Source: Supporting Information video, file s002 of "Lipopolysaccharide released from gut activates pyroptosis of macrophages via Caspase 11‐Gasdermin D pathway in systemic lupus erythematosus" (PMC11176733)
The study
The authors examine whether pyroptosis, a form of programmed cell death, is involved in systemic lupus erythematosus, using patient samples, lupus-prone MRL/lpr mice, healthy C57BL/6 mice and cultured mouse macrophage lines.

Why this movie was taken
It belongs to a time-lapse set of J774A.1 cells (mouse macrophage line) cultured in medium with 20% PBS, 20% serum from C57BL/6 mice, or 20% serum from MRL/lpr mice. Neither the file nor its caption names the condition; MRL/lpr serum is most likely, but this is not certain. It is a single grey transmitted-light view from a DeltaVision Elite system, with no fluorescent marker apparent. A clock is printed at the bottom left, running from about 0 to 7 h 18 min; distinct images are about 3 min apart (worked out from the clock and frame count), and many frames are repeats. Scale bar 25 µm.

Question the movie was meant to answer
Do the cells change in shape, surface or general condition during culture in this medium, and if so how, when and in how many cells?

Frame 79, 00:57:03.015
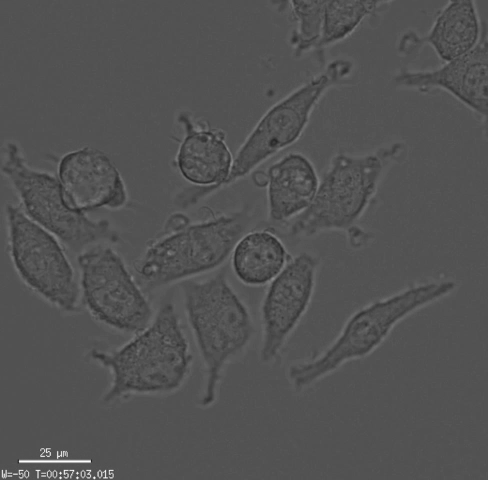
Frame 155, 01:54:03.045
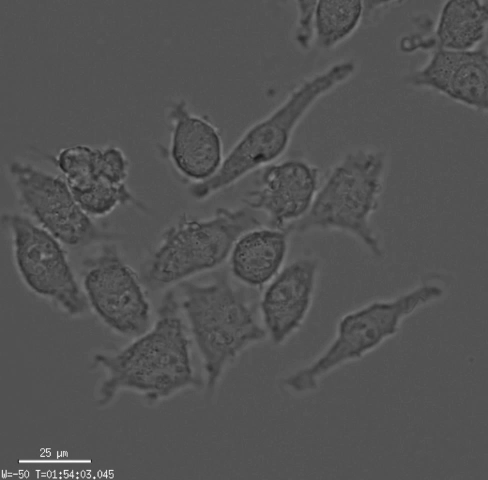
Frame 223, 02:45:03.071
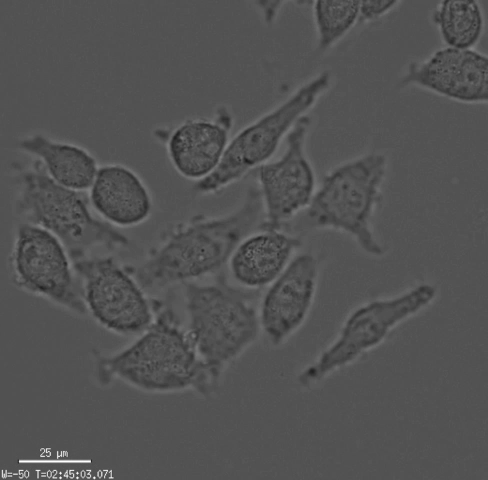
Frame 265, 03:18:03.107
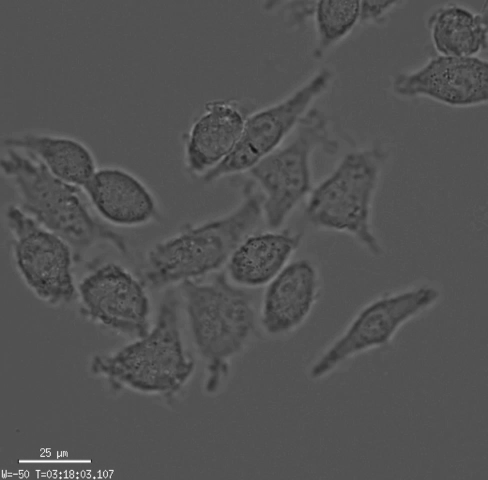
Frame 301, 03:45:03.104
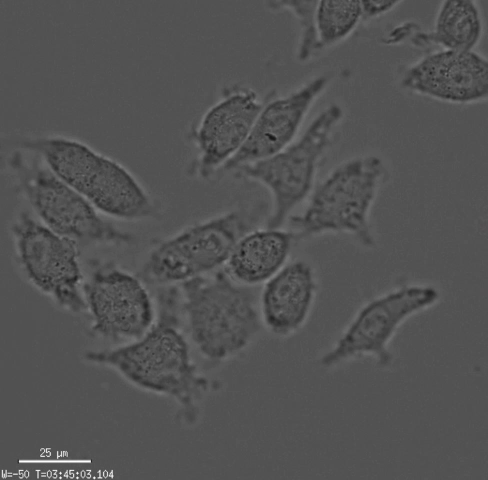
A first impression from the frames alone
One rounded macrophage cleaves into about three lobes, then two of them merge within about half an hour. Seen: the cell is a single body with a blistered end at 1 h 39 min, a cluster of at least three lobes at 1 h 51 min to 2 h 03 min, and two smooth bodies by 2 h 15 min to 2 h 27 min. Established knowledge: apoptotic fragments do not usually smooth out and re-adhere, whereas cleavage furrows can regress. Inference: a three-way cytokinesis in which one furrow regressed is the simplest reading. Chromosomes are not visible, so mitosis is not proven. A single case cannot be tied to the medium.

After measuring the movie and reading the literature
One macrophage splits in three, then re-fuses
In one film, a single rounded mouse macrophage pinched into three lobes, two of which merged within about half an hour, and roughly an hour later the last two also appeared to join, leaving one large cell that stayed intact to the end.

What this film cannot test comes first: chromosomes, spindle poles and nuclei are not visible, and only one cell in one of three movies does this. What can be seen is the shape.

The first reader saw a rounded macrophage form about three lobes, two of which merged. That is correct, but the story stopped too early.

The cell is round, with retraction fibres, from the first frame until about 1 h 39 min. A notch then cuts in while the surface blebs hard for about fifteen minutes. Blebs make short-lived extra lobes, so counting there is unsafe. When blebbing ends three smooth bodies remain, of about 133, 155 and 187 µm2 against 360 µm2 for the mother. The notch between the right-hand two is still 10-12 µm deep at 2.05-2.15 h and under 1 µm by 2.25 h. Brightness of the groove between them is a mixed measure and does not confirm the merger alone.

The remaining unequal pair shares a narrow neck for about an hour. At 3.25-3.40 h the neck opens, and by about 3.75 h there is one spindle-shaped body, still intact at the end. The bright ridge between the bodies falls from a median of 95.8 to 89.0 grey levels; a touching pair that does not merge keeps 100.0, though with only one control pair and overlapping ranges. A faint midline at frames 306-313 leaves open that the bodies overlap rather than join.

Rounding, blebbing confined to furrowing and re-spreading are what an abnormal mitosis looks like (established knowledge). Death is unlikely because the product is smooth, adherent and intact, unlike the ghosts in s003. I infer a three-way mitosis (about 70%) whose furrows regressed in two steps. A two-way division with a temporary third lobe is the main rival.

The event says nothing about lupus serum. The C57BL/6 panel of Figure 2C matches s001 and s003 resembles the MRL/lpr panel, so this film is probably, not certainly, the PBS control. The passages read, Figure 2 and the supplement do not mention division.

The same sequence, three daughters, fusion to two, sometimes regression, was filmed in chrysotile-treated human cells (PMC4891019). Spontaneous tripolar mitosis with failed cytokinesis is known in MCF10A (PMC13325660), and failed two-way cytokinesis in RAW264.7 (PMC5127043). What remains new is one instance in J774A.1. A histone and membrane reporter would settle poles, nuclei and frequency.

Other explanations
1. Two-way mitosis with a temporary third lobe from blebbing or an off-axis furrow: about 15%. For: blebs made extra lobes; right-lobe groove measures are mixed. Against: three bodies of 133-187 um2 outlast blebbing, and the notch is still 10-12 um deep at 2.05-2.15 h.
2. Abscission, then true cell-cell fusion of the last two: about 10%. Against: they stay touching at a narrow neck throughout. Severing cannot be seen.
3. One body beside or under the other, not joined: about 10-15%. For: faint midline at frames 306-313, overlapping ridge ranges. Against: neck widens continuously, one smooth outline for over 3 h, no area lost.
4. Apoptotic fragmentation: about 2%. Against: bodies smooth over, rejoin, re-spread and stay intact.
5. Pyroptosis of this cell: about 1%. Against: no ballooning or ghost; ghosts are obvious in s003.
6. Repeats, splice or focus: about 1%. Against: repeats removed, gradual change over many distinct images.
Rivals 2 and 3 concern only the second merger and are not exclusive of abnormal mitosis.

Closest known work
Nearest: PMC4891019 (opened in part). Chrysotile-treated human RPE-1 and LC-HK2 cells filmed: multipolar mitoses made 2 to 4 daughters, often followed by fusion, including division in three then fusion to two, which either finished cytokinesis or regressed. Same sequence; differs in cell type and asbestos treatment. Left as new: only an instance in a mouse macrophage line without fibres.
PMC13325660 (opened in part): spontaneous tripolar mitosis in MCF10A at about 1-2%, with cytokinesis failure during or after; no treatment, nuclear dye, epithelial cells.
PMC6721694 (opened in part): heat-stressed MGC-803 and MCF-7, multipolar divisions, cytokinesis failure, cell-pair fusion lasting on average 123.5 and 46.9 min.
PMC5127043 (opened in part): RAW264.7 macrophages, film of failed cytokinesis giving a binucleate cell; 9.97% with nanoparticles, 0.83% in controls.
PMC8016882 (opened in part): cites mitotic defects as a route to multinucleated giant macrophages.
PMC4751386 (abstract only): incomplete cytokinesis in osteoclasts.
No film of three-way division in J774A.1 turned up; the search reads titles and abstracts only.

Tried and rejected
- Watershed areas and halo-to-halo neck width: leaked; replaced by hand ellipses and ridge brightness.
- Groove brightness between the two right lobes: no clear fall; notch depth used instead.
- First ridge control misplaced, corrected.
- Metaphase plate and final nuclei: not resolvable.
- Other divisions: round pair at the right edge of s001 and round cell at the right edge of s003 never gave a clear division; top-edge events are cut by the frame.
- Link to lupus serum: rejected; one cell, and the movie is probably PBS.

